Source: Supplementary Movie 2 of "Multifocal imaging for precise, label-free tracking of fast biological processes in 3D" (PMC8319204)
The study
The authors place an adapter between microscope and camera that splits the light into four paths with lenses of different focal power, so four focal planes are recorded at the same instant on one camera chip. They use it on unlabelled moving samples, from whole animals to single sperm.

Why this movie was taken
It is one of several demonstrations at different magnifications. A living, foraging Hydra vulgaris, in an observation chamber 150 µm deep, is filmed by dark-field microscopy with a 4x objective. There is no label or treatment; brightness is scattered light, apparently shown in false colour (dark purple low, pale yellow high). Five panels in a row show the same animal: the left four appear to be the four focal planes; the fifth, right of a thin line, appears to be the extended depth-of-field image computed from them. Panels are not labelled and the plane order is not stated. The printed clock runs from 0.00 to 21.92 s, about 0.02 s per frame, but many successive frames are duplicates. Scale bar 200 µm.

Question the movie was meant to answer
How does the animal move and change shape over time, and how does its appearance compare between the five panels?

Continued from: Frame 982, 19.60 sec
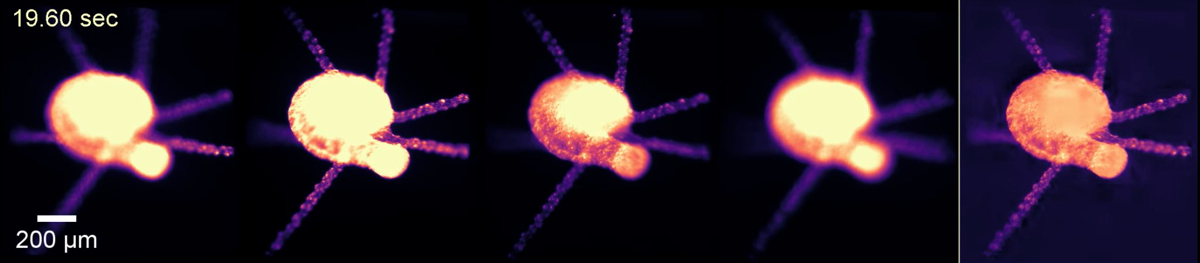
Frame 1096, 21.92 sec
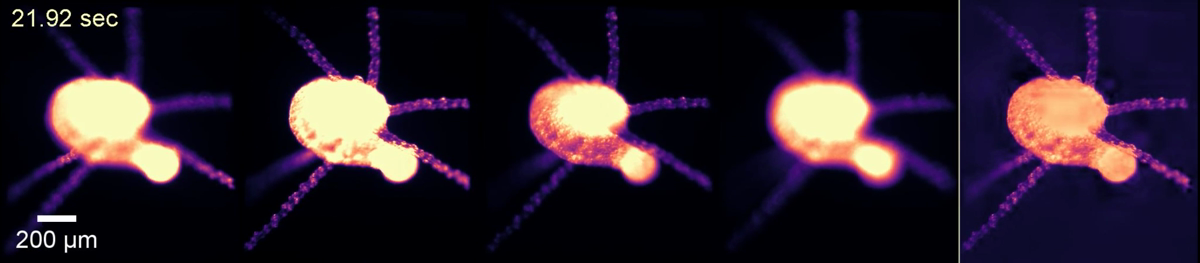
The polyp is spreading its tentacles further while its column stays stout and its sideways drift has almost stopped. The column shifts only about 30 µm towards the lobe side, but the re-extended tentacle sweeps by roughly 300 µm at its outer visible part, towards the tentacle beyond the lobe. On the opposite side, the outer headward tentacle next to the lobe swings about 150 µm in the same general direction, and its neighbour moves only about 20 to 50 µm. These steady, unequal sweeps turn opposite ways around the column, so simple rotation of the animal cannot explain them. Local shortening and relaxation of longitudinal muscle processes is likely, though tilting of the whole tentacle ring could contribute. The re-extended tentacle's beads now resolve near its base in the first panel, where it crosses in front of the column's margin.

The foot-end lobe moves about 60 µm outward, twice the column's shift, so the neck stretches or turns further. The outline of column and lobe together lengthens by about 50 µm and narrows by about 30 µm. This fits modest elongation, mainly at the lobe end, but a turn in depth could produce it too.

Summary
The Hydra polyp is a two-layered epithelial tube. From other work, its ectodermal muscle processes shorten it, its endodermal ones squeeze it, and a nerve net coordinates both. Over 22 s it changed from a stout oval with folded-back tentacles to a rounded column with six radiating tentacles and a distinct knob.

The column bent into a bean shape and then an arch (about 3–12 s), while also being displaced bodily. Asymmetric ectodermal contraction probably drove the bending. One tentacle shortened and disappeared (11.0–12.2 s); a contracted tentacle then appeared on the opposite side, overlapped the notch and extended (12.3–13.7 s). Another shortened while sweeping towards the foot end, vanished there by about 14 s, and a tentacle re-extended from that margin after about 17 s. Six strands can be counted before and after, so these are probably two cycles of retraction and re-extension by the same tentacles. The lobes closed the notch again by curling (15–16 s). Neighbouring tentacles often moved differently, which favours local muscle control. Some motion was passive, since column and tentacles were carried together at about 12.8 s and 16.6 s. After 17 s the presumed foot end became a rounded knob on a neck. From 16.3 to 21.9 s the outline of column and knob lengthened by about a quarter and narrowed by about 15%, through regional elongation or turning. The head-to-foot assignment remains tentative.

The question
The movie answers this partly. Shape change is clear: the oval (0.00 s) bends (9.48 s), arches (11.92 s), rounds (16.64 s) and gains a knob (21.92 s), as tentacles bend, retract and extend. Bending, tilting and passive transport are not always separable, many tentacle tips leave the view after about 9 s so their lengths are lower limits, and no calibrated depth is shown.

The panels differ clearly. The first and second resolve different tentacles (9.48 and 12.64 s), the third best shows the column's granular epithelium, and the fourth is mostly blurred. The fifth combines sharp tentacles with surface texture, but it discards depth order, and its smooth central column should not be read as smooth tissue.

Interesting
1. One tentacle shortened within about 1.2 s, and a tentacle, probably the same one, extended to at least 350 µm in about 1.4 s, without a body-wide contraction. Each tentacle may have its own motor control; earlier work describes pacemaker activity in isolated tentacles (cited in PMC7452734), and the tentacle endoderm lacks nerve cells (PMC10942621), so such control would probably be ectodermal. Confidence is moderate, because folding could mimic length change and identity is inferred across a gap. Calibrated 3D tracking with calcium imaging of neurons and ectodermal muscle would test this.

2. The presumed foot end became a knob on a narrow neck while the rest of the column stayed stout. This could be regional endodermal squeezing that re-extends the stalk. Confidence is low: a turn in depth, or a misidentified end, is possible. A side view, a basal-disc marker and layer-specific calcium reporters would help.

3. Less scattering patches appeared, faded and reappeared as the column bent, often in several planes. Scattering may report epithelial thickness and so local strain. Confidence is low to moderate, since tilt and saturation also alter brightness. Unsaturated imaging alongside membrane-labelled light-sheet thickness measurements would test it.

